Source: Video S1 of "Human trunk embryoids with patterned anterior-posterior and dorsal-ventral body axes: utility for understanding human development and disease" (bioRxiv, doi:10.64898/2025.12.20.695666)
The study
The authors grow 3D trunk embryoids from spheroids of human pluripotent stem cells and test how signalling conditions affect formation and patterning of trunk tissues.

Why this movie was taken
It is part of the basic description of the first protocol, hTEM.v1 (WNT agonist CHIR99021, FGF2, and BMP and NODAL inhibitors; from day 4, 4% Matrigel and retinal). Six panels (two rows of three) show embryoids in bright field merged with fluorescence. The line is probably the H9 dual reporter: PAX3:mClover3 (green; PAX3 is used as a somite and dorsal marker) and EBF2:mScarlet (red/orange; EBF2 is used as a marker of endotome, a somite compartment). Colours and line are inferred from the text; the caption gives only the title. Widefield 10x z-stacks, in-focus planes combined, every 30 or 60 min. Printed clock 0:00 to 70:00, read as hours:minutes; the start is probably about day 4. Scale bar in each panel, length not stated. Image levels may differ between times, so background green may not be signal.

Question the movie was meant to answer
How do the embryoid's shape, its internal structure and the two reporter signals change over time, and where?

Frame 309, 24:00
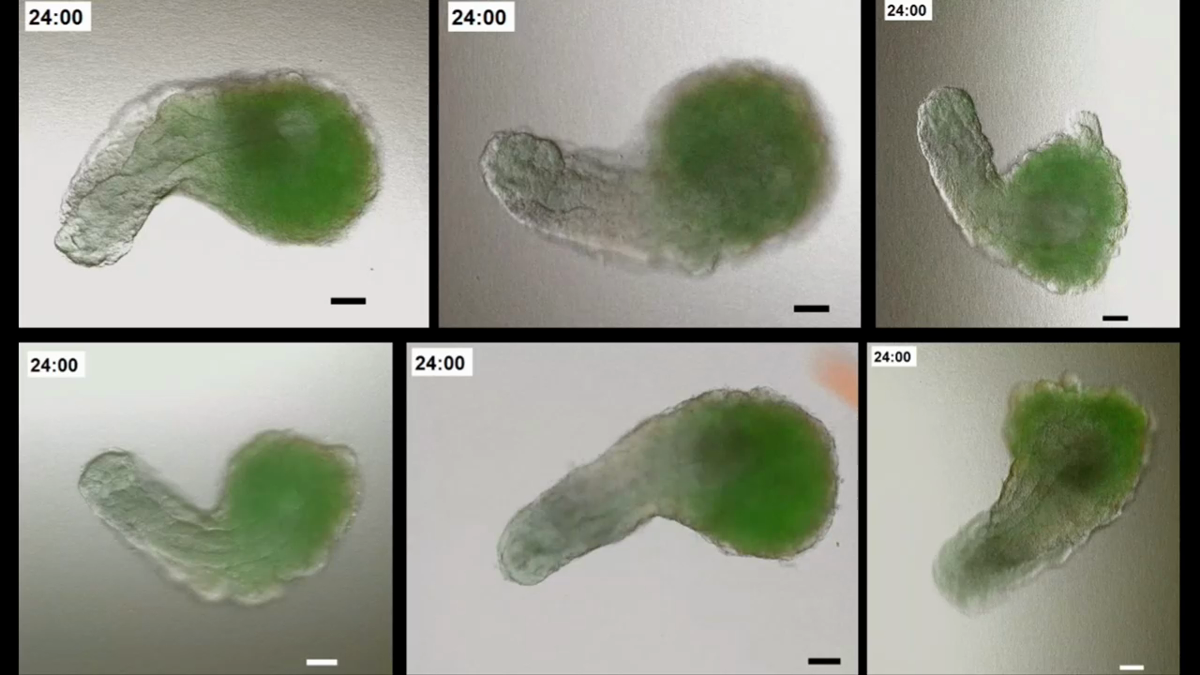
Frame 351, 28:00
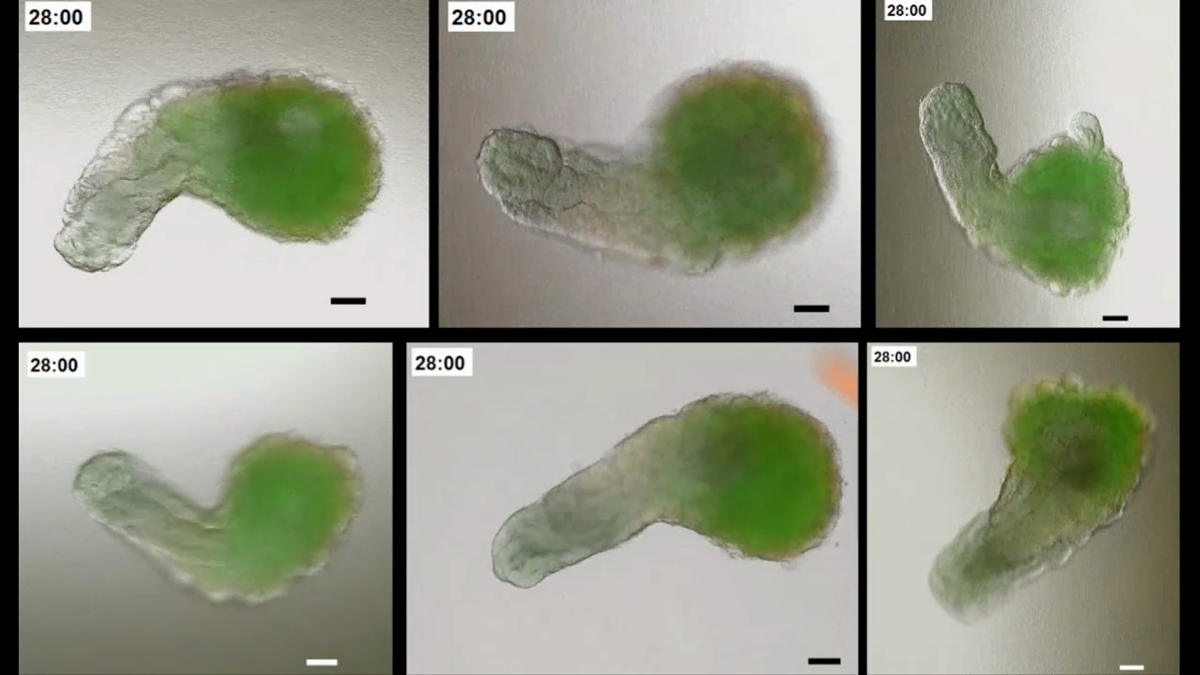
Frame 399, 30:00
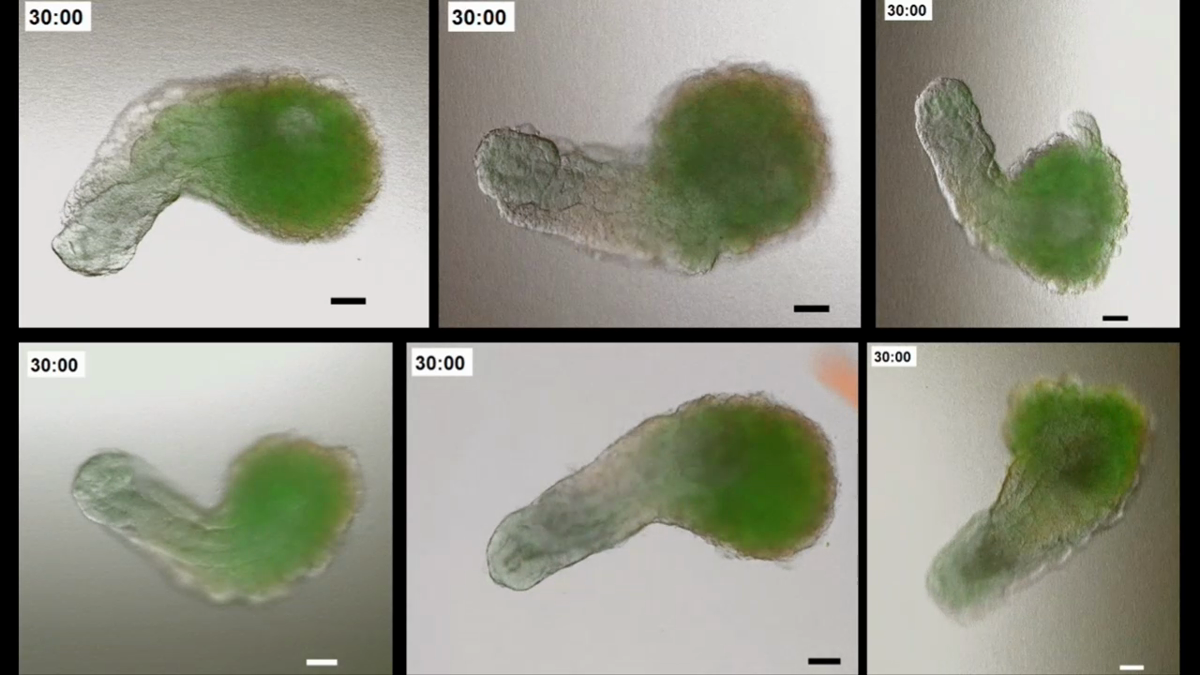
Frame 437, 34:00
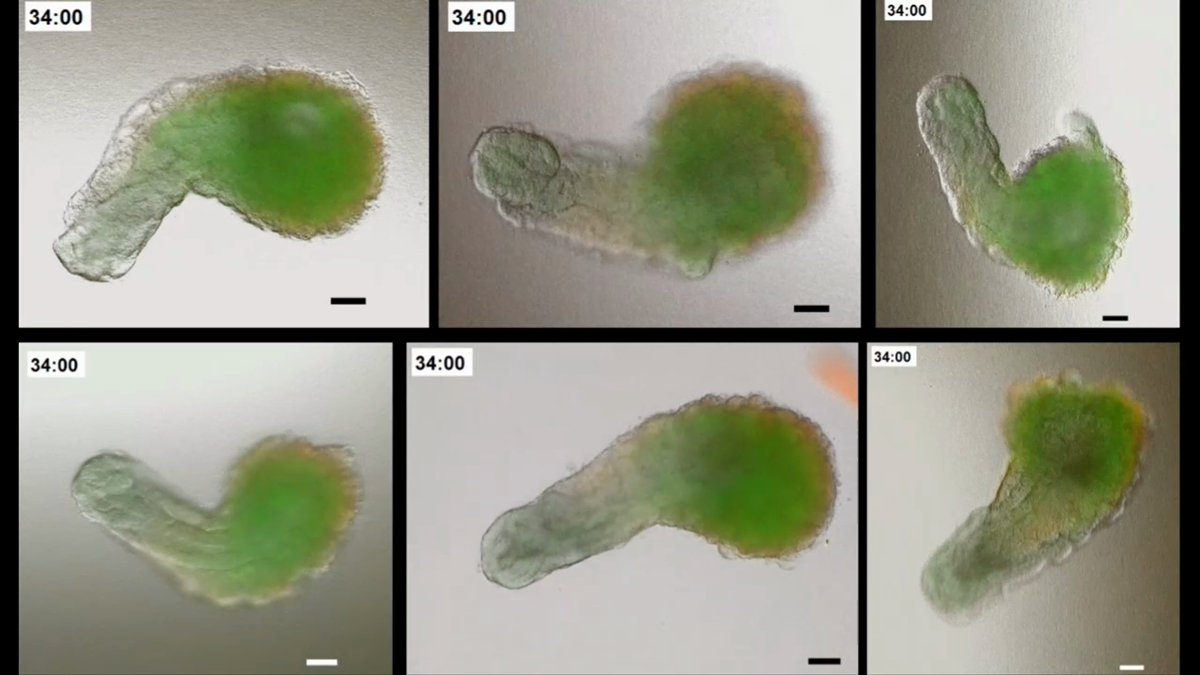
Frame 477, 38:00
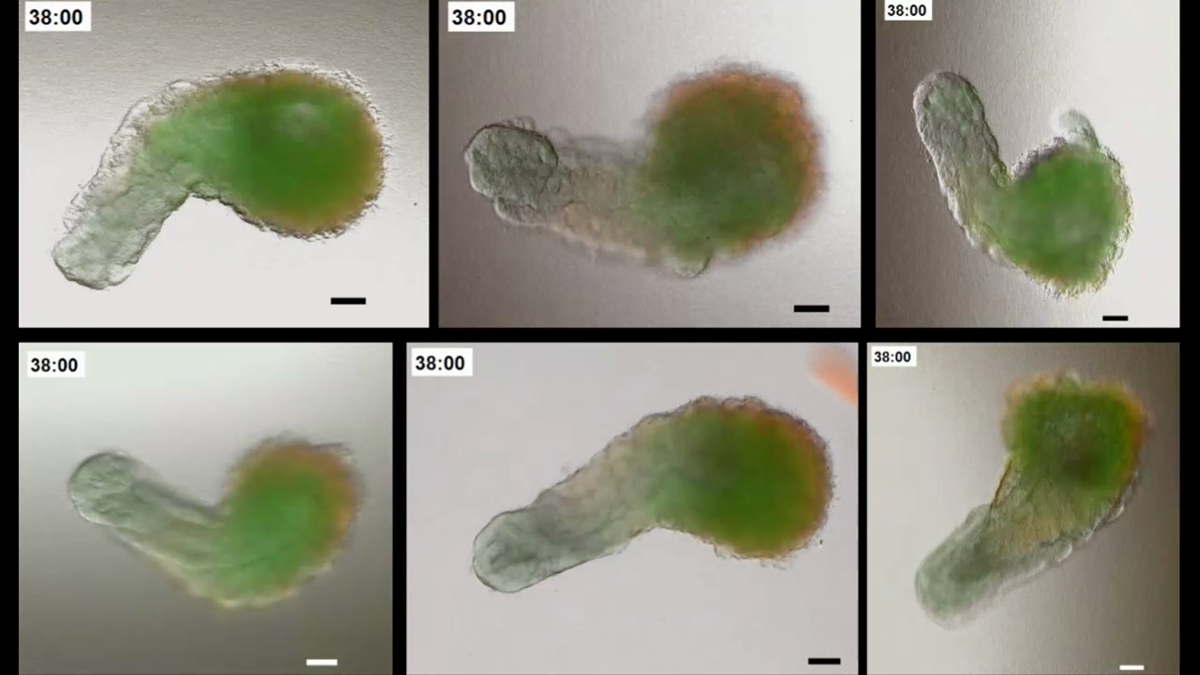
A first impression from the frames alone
EBF2-tinged, lobed flank tissue lies on the convex side of the bend in all six embryoids. The notes treat the flank lobes and flank EBF2 one embryoid at a time, but together they share a side. Lobes, scallops or EBF2 tinge follow the convex margin: the upper left and lower middle outer flanks, the lower left and upper middle lower margins, the lower right outer flank, and more weakly the upper right outer flank. The concave side stays smoother and mostly without EBF2 along the stalk. The bend is already present at 0:00, well before lobes or EBF2, so curvature predicts the side. One guess is that paraxial mesoderm lies mainly on one side and neural or axial tissue on the other, so unequal growth bends the stalk. Another is that stretch or better access to matrix and retinal on the convex side favours this fate. Either would mean the embryoids have a second, transverse axis that the background does not mention.

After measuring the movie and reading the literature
Somite-like lobes favour the bend's outer side
In six of six filmed human trunk embryoids, somite-like bumps along the stalk looked clearest on the outer side of the bend, but only four of six clearly made more of the red EBF2 reporter there, and three of five scorable still specimens in the same paper break the rule.

Three tests this claim needs could not be run on a flat merged movie: scoring blind to the bend, imaging all round the stalk, and marking neural against mesodermal tissue. The cause is therefore untested.

A trunk embryoid should carry somites in pairs beside a neural tube. The first reader noticed that bumps and EBF2 tinge on the bent stalk share a side, the outside of the bend.

The bumps largely bear this out. Unrolled flanks show scallops or rounded lobes more clearly on the convex edge in six of six embryoids, by unblinded eye, weakest in the upper right. An unvalidated roughness measure agrees in five of six at 24 and 70 h but four of six at 48 h, with the upper right reversed throughout. Rounded outlines also lie over the stalk face.

The reporter half is weaker. After correction for green, the convex stalk is redder over the last ten hours in four of six (upper middle 30.6 against 3.8; lower middle 21.1 against 2.5; upper left 19.1 against 6.8; upper right 22.3 against 10.7). The lower left ties (13.3 against 11.6) and the lower right is reversed (11.4 against 17.5). At 36-48 h only three of six favour the convex side, and at 24 h none clearly does. In the bulb, where EBF2 is strongest, the concave side is redder in four of six. Convexity alone does not predict EBF2.

The likeliest reading is anatomical, and inferred: the neural tube runs nearer the inside of the bend, with a fuller strip of paraxial mesoderm outside it, and EBF2 marks the outer face of somites. A pale outer layer before segmentation is clear in two of six. One sectioned second-protocol embryoid shows tube inside, presomitic mesoderm and determination front outside.

It is not a rule for this protocol. Of five scorable first-protocol stills, two agree and three oppose: a day-7 embryoid with lobes inside the bend, one with its neural tube outlined on the outside, and one with SOX2 tissue along the outer margin and lobes on both sides. Electron microscopy marks somites on both sides, and sections show two neural tubes. Side projection of paired somites, one row hidden, remains a strong rival.

The paper states bilateral somites and anterior, peripheral EBF2 and plots a one-sided layout without remark. The nearest opened paper, on human trunk-like structures, already has a mediolateral somite axis. What remains new is a modest association in six chosen embryoids.

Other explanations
1. Ordinary bilateral somites in side projection, the concave row hidden by the bulb overhang, over the stalk face, or out of focus. For: only about 100 um of z was combined; rounded outlines lie over the stalk face in LL and LM; SEM and text report both rows. Against: UM and LM have an exposed concave edge with almost no red at 60-70 h (3.8 and 2.5). About 0.35; can coexist with the best explanation.
2. Crease geometry or compression smooths or hides the concave flank (mechanics, not tested). For: lobes are best seen where the outline is free. Against: LM is nearly straight late, its concave edge is free, yet it stays one-sided. About 0.10.
3. Stretch or better access to matrix/retinal on the convex side induces EBF2. For: that flank is more exposed. Against: concave bulb redder in 4/6, and LR stalk reversed. Not tested directly. About 0.05.
4. Display or colour artefact. Green-only bulbs score R-B of 17-36, so uncorrected orange is biased. Correction, outside background and tip control leave four cases whose convex sides face different ways. Below 0.05 for those four; plausible for LL and LR.
5. Chance or selection: lobes 6/6 by unblinded eye, sign test p=0.03 two-sided; EBF2 4 of 5 decisive cases, not significant.

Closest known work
PMC12717004 (human trunk-like structures), nearest, opened by word search. Same: neural tube alongside somites without notochord, and a mediolateral axis (ALDH1A2 highest on the tube-adjacent side of somites, PAX6 biased to the somitic side). Differs: no match for bend, bent, curv, EBF2 or one side.
PMC11469962 (human RA-gastruloids), opened by word search. Same: neural tube with somites, neural-crest-like cells on one side of the tube, pairing of two somite rows scored. Differs: no bend rule found.
PMC12485718 and PMC8906808: seen in search only, not opened.
Left as new: only the association, in six embryoids, of the lobed flank (and stalk EBF2 in four) with the outside of the bend. Five title-and-abstract searches found no paper on this.

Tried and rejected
Automatic whole-outline segmentation failed on uneven backgrounds, so flanks were traced by hand. Raw red-minus-blue rejected: green-only bulbs already score 17-36. Edge roughness kept as weak support only: unvalidated, UR reversed at all three times, UL at one. 'All six' for EBF2 rejected: LL ties, LR opposite. 'EBF2 follows convexity' in the bulb rejected: concave redder in 4/6. 'Anterior position explains EBF2 on every flank' rejected as a rule: the LR convex flank falls to -1 at station 3-4 before rising. An axis the paper ignores rejected: it discusses D-V and bilateral layout at length.

